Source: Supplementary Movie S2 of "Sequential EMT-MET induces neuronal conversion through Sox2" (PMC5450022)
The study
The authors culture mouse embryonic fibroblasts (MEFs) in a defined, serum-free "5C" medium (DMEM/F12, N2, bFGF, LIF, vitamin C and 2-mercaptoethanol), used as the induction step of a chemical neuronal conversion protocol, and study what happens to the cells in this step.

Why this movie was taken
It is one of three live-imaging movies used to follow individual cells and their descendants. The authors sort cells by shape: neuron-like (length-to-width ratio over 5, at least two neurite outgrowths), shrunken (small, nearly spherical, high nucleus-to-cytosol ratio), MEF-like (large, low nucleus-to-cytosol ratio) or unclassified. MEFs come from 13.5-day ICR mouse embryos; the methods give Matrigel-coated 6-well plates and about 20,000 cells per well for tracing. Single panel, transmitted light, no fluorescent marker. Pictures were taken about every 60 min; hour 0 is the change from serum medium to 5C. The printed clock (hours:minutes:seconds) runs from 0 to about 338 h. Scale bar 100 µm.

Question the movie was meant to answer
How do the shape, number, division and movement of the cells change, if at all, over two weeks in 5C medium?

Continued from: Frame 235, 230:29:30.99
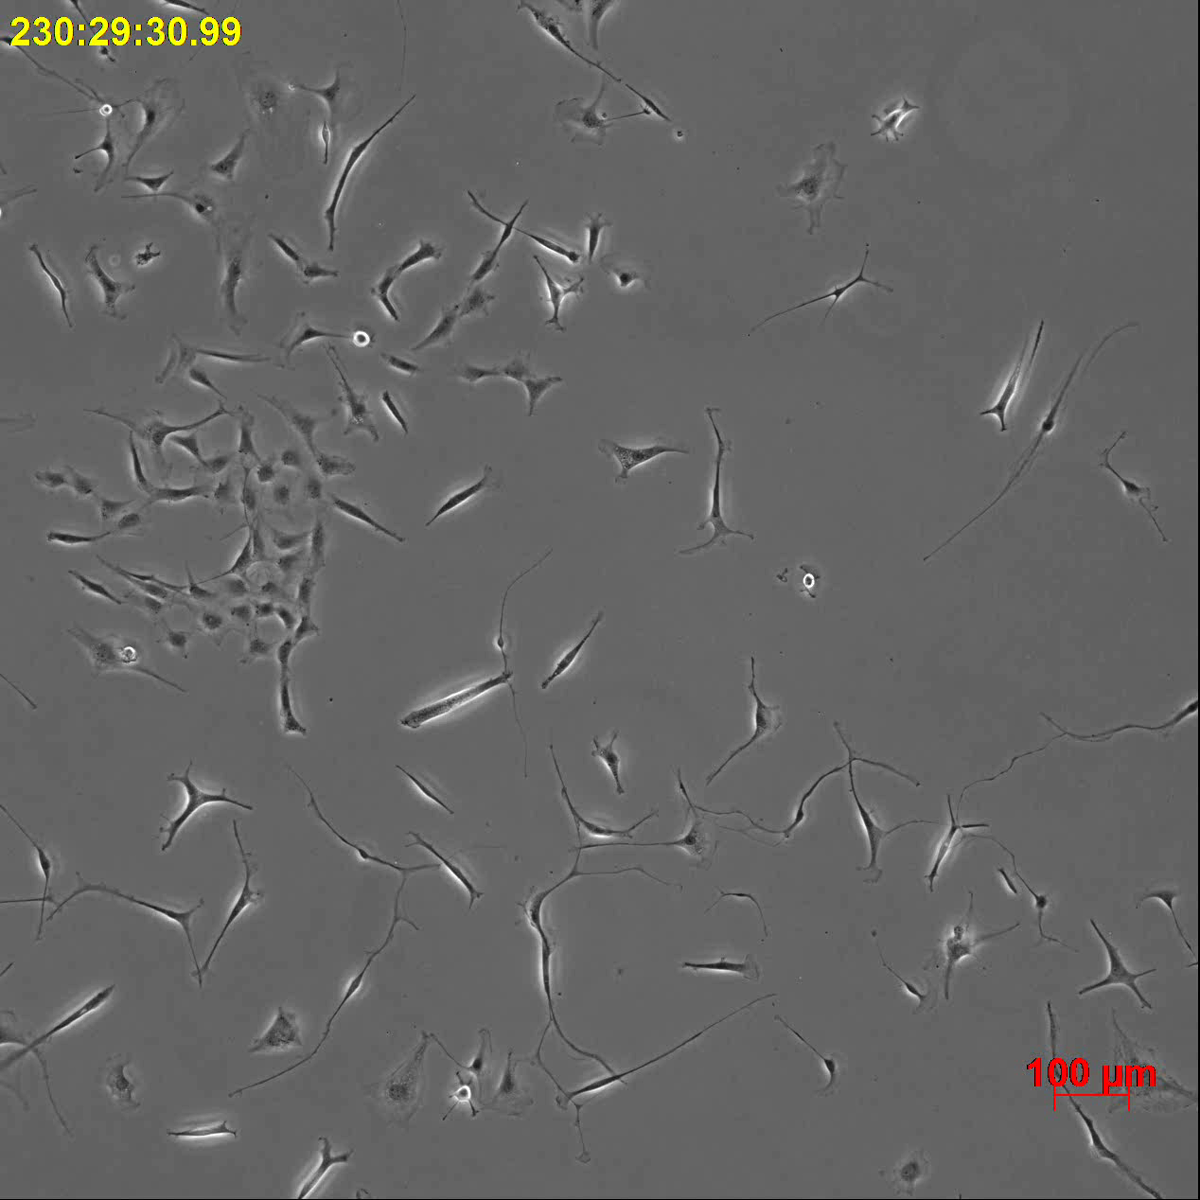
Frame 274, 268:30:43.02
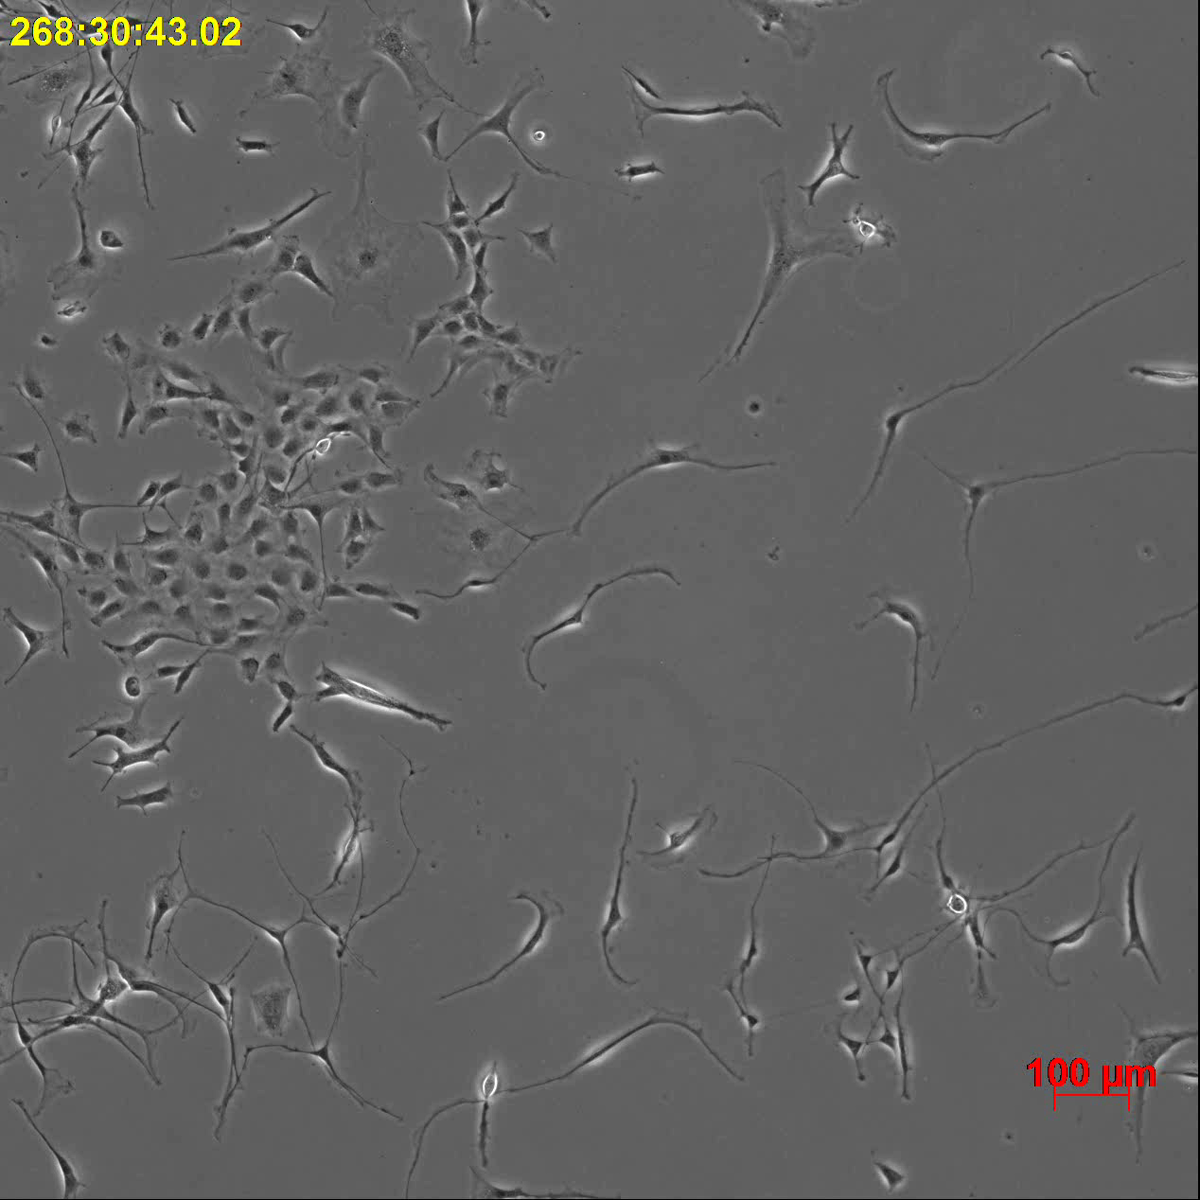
The small cells keep multiplying: the left colony grows from roughly 40–50 cells to about 100, so the slowdown I inferred at 230 h did not last. A doubling in about 38 h in this crowded patch fits local division under bFGF and insulin, with some immigration. A second, smaller cluster consolidates above and to its right by about 256 h, where loose elongated cells lay before. Such cells may shorten as they divide and adhere, so clustering could change shape without any change of lineage.

The slender cells gather by another route. From about 256 h, several interlace long processes at lower left, probably through migration and adhesion, though division is possible. One small flat cell beside them barely moves throughout, so this motility is selective.

The thick spindle contracts sharply at 244–245 h, just after a break in the clock, and the slender cell parts from it, so that outgrowth gave no lasting attachment. The spindle stays a bright sphere for about four hours and, from about 250 h, slowly flattens and re-elongates along a new axis. It yields only one cell, so this is reversible contraction, probably triggered by handling, rather than mitosis or death.

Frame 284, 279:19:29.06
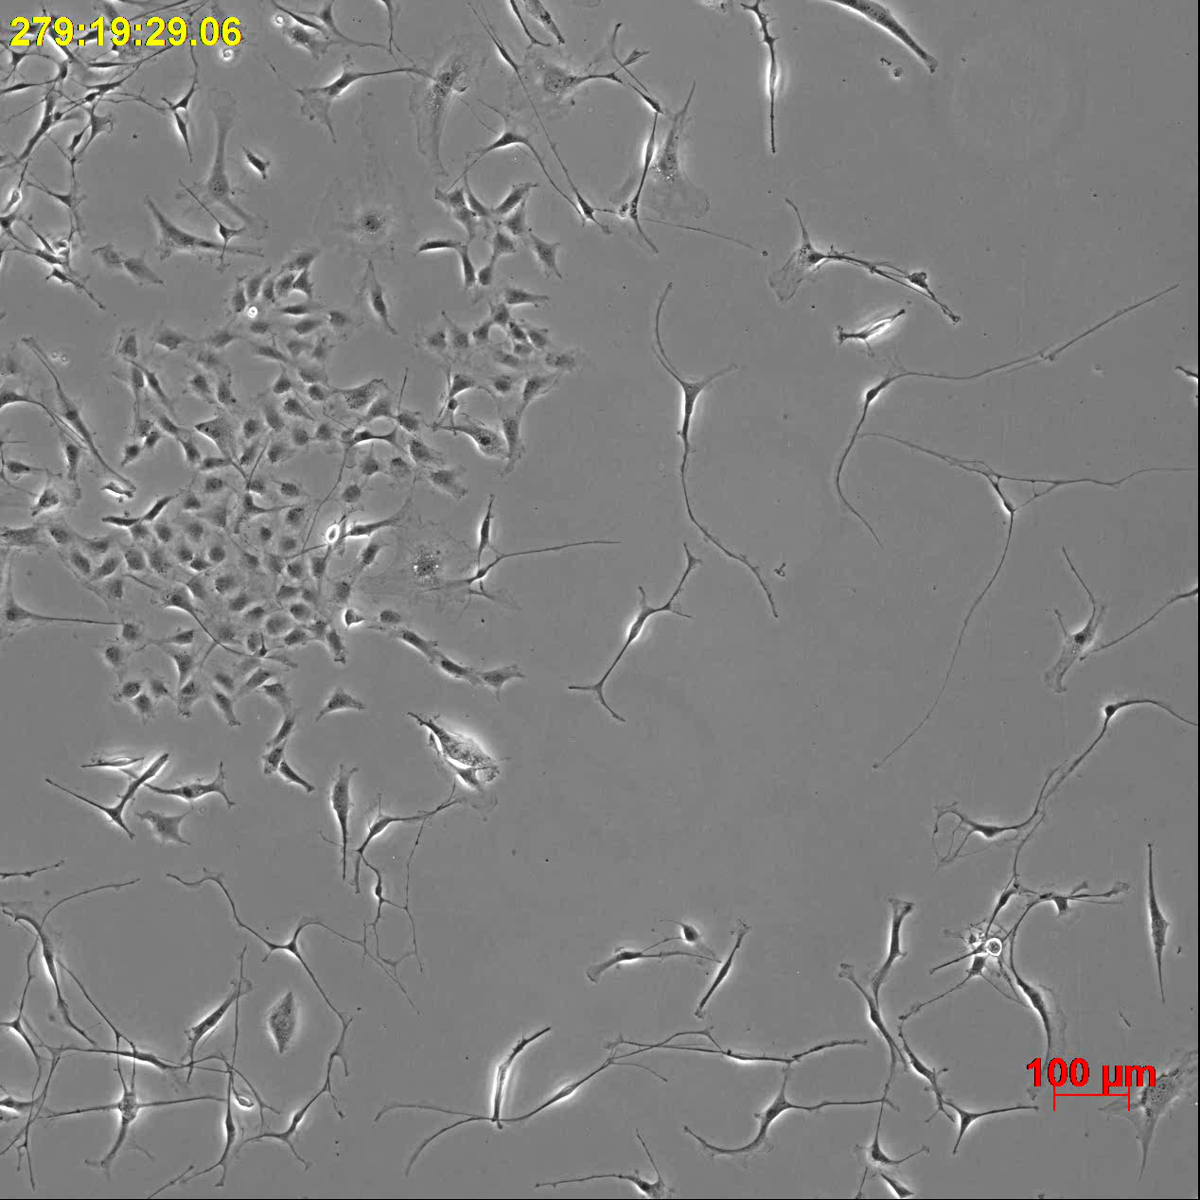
The left colony is spreading outward as well as filling in. A file of small cells leaves its lower-right edge and advances steadily, by about 150 µm, without breaking contact, probably by cell–cell adhesion behind actin-driven leaders. The colony now holds perhaps 120–140 cells and has nearly joined the upper cluster, so continued division and migration both seem likely. Slender cells also lie across it, so it is not purely clonal.

The slender cells reorient rather than settle. The mid-field bipolar cell turns its axis by about 274 h and then lengthens to roughly 450 µm. Near the right edge, another cell's downward process grows to nearly 400 µm, consistent with microtubule-supported extension. Lower left, a small body shifts about 80 µm while its fine branches re-form beneath it. More slender cells gather at upper left, probably including immigrants.

The thick spindle bulges at 276–277 h, then becomes short, ragged and textured by 279 h. It recovered from rounding before, but early death is now plausible; re-spreading would argue against it.

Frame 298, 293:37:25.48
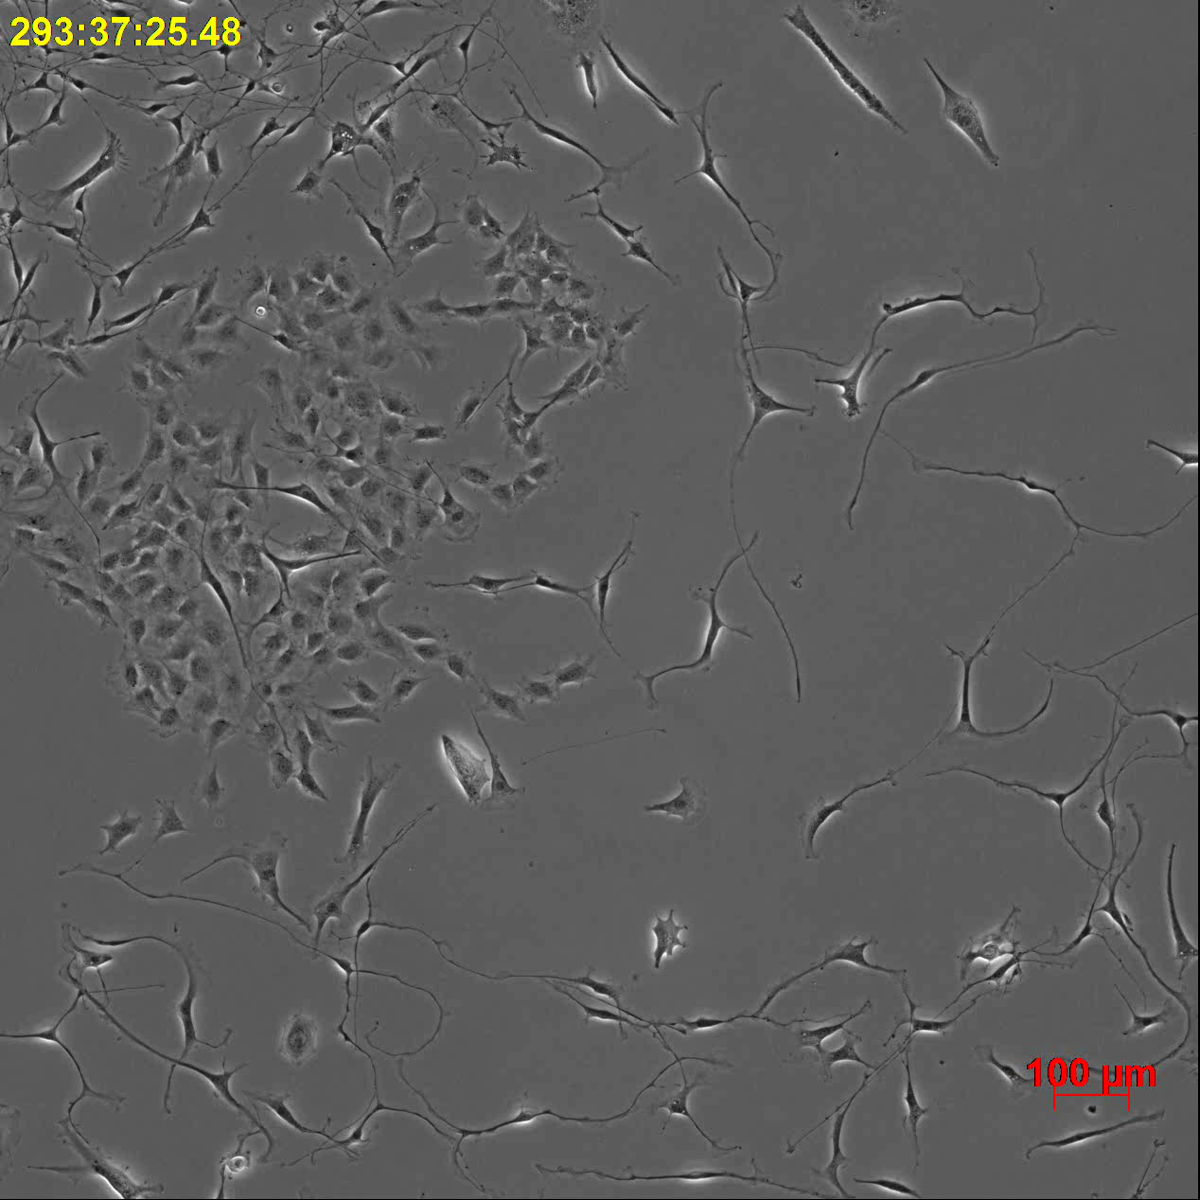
The thick spindle is alive: it re-spreads, so the early death I suggested at 279 h now looks unlikely. It lengthens by 281 h, broadens into a curved, textured cell that lasts to 292 h, then draws in abruptly across a break in the clock at 292–294 h, probably by the same handling-triggered actomyosin contraction that rounded it near 245 h.

The left colony keeps enlarging and becomes continuous with the upper cluster, reaching perhaps 160–180 small cells. Many remain flat and polygonal without mass rounding, consistent with continued division in place, though no cleavage is resolved. Its lower-right file advances roughly another 90 µm but ends with gaps between cells, so their cohesion is loose and probably involves transient contacts. Dark, long-armed cells move among the residents, reinforcing that the patch is mixed.

The slender cells rewire faster than they travel. Mid-field, two bodies meet in a bright junction at about 288–291 h and part by 293 h. Along the bottom, processes now link into a nearly continuous chain, probably through adhesion and guidance; synapses cannot be inferred.

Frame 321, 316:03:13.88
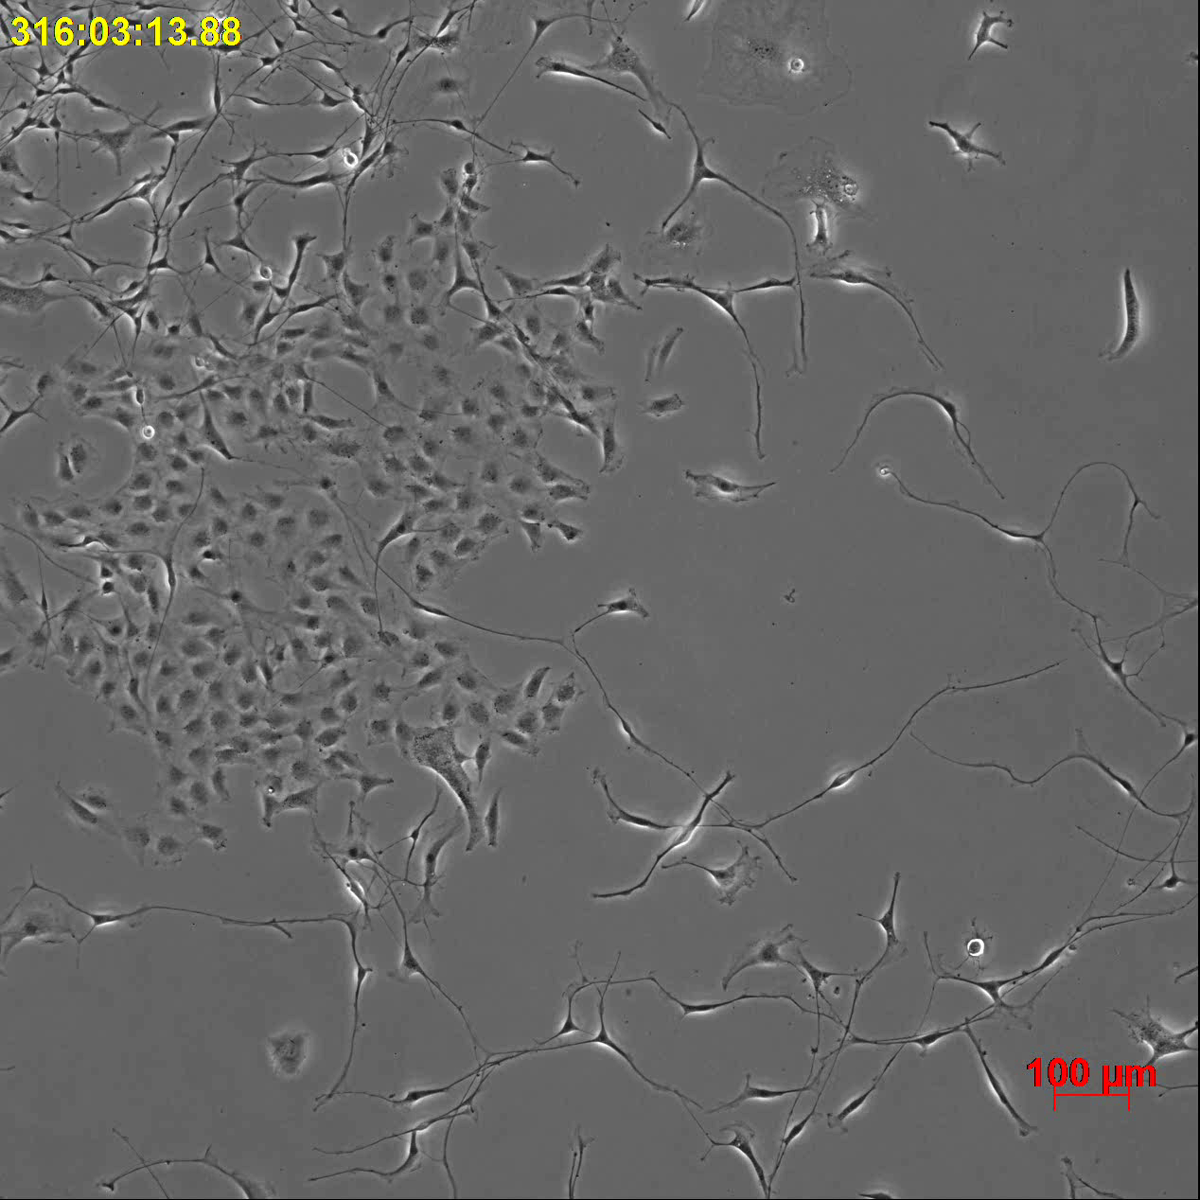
The small cells keep multiplying, but the left colony now mostly fills in rather than spreads. The gaps between it and the upper cluster close into one sheet of perhaps 220–250 cells, while the tip of the lower-right file hardly advances and cells crowd in behind it. Division under bFGF and insulin, with some immigration, fits best; the few round, bright or condensed cells could be mitotic or dying. Many residents stay polygonal, without the colony turning neuron-like as it crowds.

The slender cells sort differently. Their upper-left network becomes denser and meets the sheet along a fairly distinct border, though some still cross it. The mid-field chain comes apart by about 301 h, and lower-left cells thin out as a bundle forms below the colony, so their links remain temporary.

The thick spindle probably survives as the large, textured cell now touching the colony. Very broad cells at upper right show MEF-like spreading persists.

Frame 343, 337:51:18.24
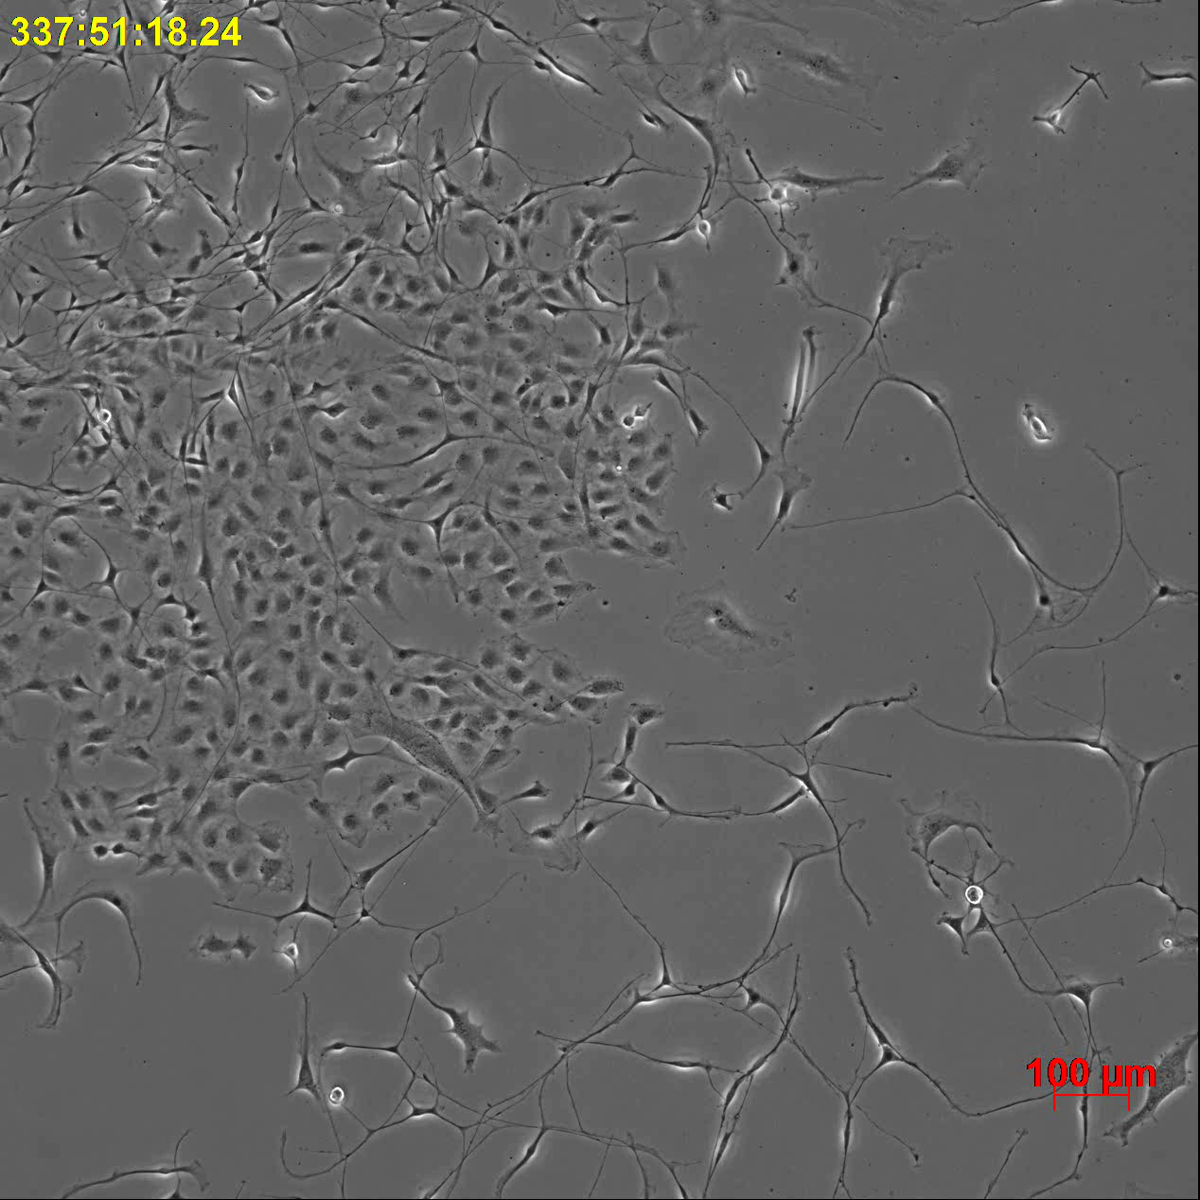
The small cells are expanding outward as well as filling in, so the mainly infilling phase I described at 316 h did not last. The sheet closes its left-hand gap, reaches that field edge, pushes its upper right margin out about 80 µm and now holds perhaps 300–350 cells. Most stay flat and polygonal, which fits continued division with crowding-driven or active margin migration, plus some immigration.

Slender cells align into a dense band along the sheet's upper border by about 327 h, probably through contact guidance. The border is leaky, though: branched dark cells lie across the sheet. The bottom network is rewired, not stabilised.

The thick textured cell remains recognisable inside the colony edge, and a nearby spindle probably flattens broadly between 334 and 338 h, so MEF-like shape survives two weeks of 5C. One round body at lower right stays round throughout, too long for mitosis.

Growth, persistence and plasticity coexist, but shape alone cannot show whether any fibroblast changed lineage.

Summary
Mouse embryonic fibroblasts, a mixed population from the start, stay adherent, motile and able to divide without serum, probably supported by Matrigel adhesion, bFGF and insulin. From 0 to 57 h, roughly 20 scattered cells become about 50, with individual divisions visible at about 21–23, 32–33 and 56–57 h. Numbers then roughly level off until about 128 h, when division elsewhere is probably offset by death and detachment; one blistered cell fragments by 90 h.

Tiny-bodied slender cells appear left of centre at about 30 h, on ground empty an hour before, so they probably settled from suspension. They extend and withdraw processes hundreds of micrometres long, move their bodies along them, and build temporary tracts.

Small compact cells at left form a colony. One divides at about 63 h, and its descendants probably account for three cells at 78 h, six at 118 h and ten at 135 h; numbers reach 40–50 at 230 h, 100 at 268 h and 300–350 at 338 h, with some immigration. They form a flat polygonal sheet, while slender cells gather along its upper border and in a lower network. Large MEF-like cells persist, so the culture diversifies rather than converting uniformly.

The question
The movie answers much of it. Shape changes clearly: mostly fibroblast-like cells at 0 h become a mixture of small polygonal, neuron-like and some MEF-like cells at 338 h. Numbers clearly rise, especially after 150 h, although counts are approximate and cells cross the field edges. Division is shown by one cell replaced within one to two hours by two, in fibroblasts and repeatedly in the small-cell patch; hourly frames rarely show the cleavage itself. No division of a slender cell could be recognised. Movement continues throughout; slender cells rewire their processes while the sheet advances collectively (268–338 h). The frames cannot show conversion: the slender pair and the colony's founder are already small when first recognised, and no lineage marker is present.

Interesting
1. Growth is focal and probably founded largely by one small cell. Its patch's rounds of division begin about 25 h apart at 106–132 h, and numbers then double about every 38 h from 151 to 338 h, assuming little immigration. A rare proliferative progenitor is plausible: in another fibroblast-to-neuron system, rare proliferating neural crest precursors are a major source of the neurons [PMC11589197]. Moderate confidence; test with genetic barcodes, EdU, faster imaging and replated single cells.

2. Fibroblasts contract abruptly at about 101, 150 and 197 h, then recover, while most slender cells and the colony keep their form. The two-day spacing fits medium changes, and clock breaks near 126 and 174 h without such rounding suggest handling alone is not enough. Brief Rho-driven contraction, with microtubules protecting slender shafts, is a guess. Test with mock medium changes, ROCK inhibition and low-dose nocodazole.

3. Slender cells appear early and later segregate along a leaky border with the sheet. The first pair holds its shape from about 30 h, so they may be embryonic neural or glial-lineage cells, guided by adhesion, rather than converted fibroblasts. Low confidence about origin; test by depleting neural and neural-crest cells beforehand, fibroblast lineage tracing, Tuj1/Sox10/GFAP staining and N-cadherin blockade.

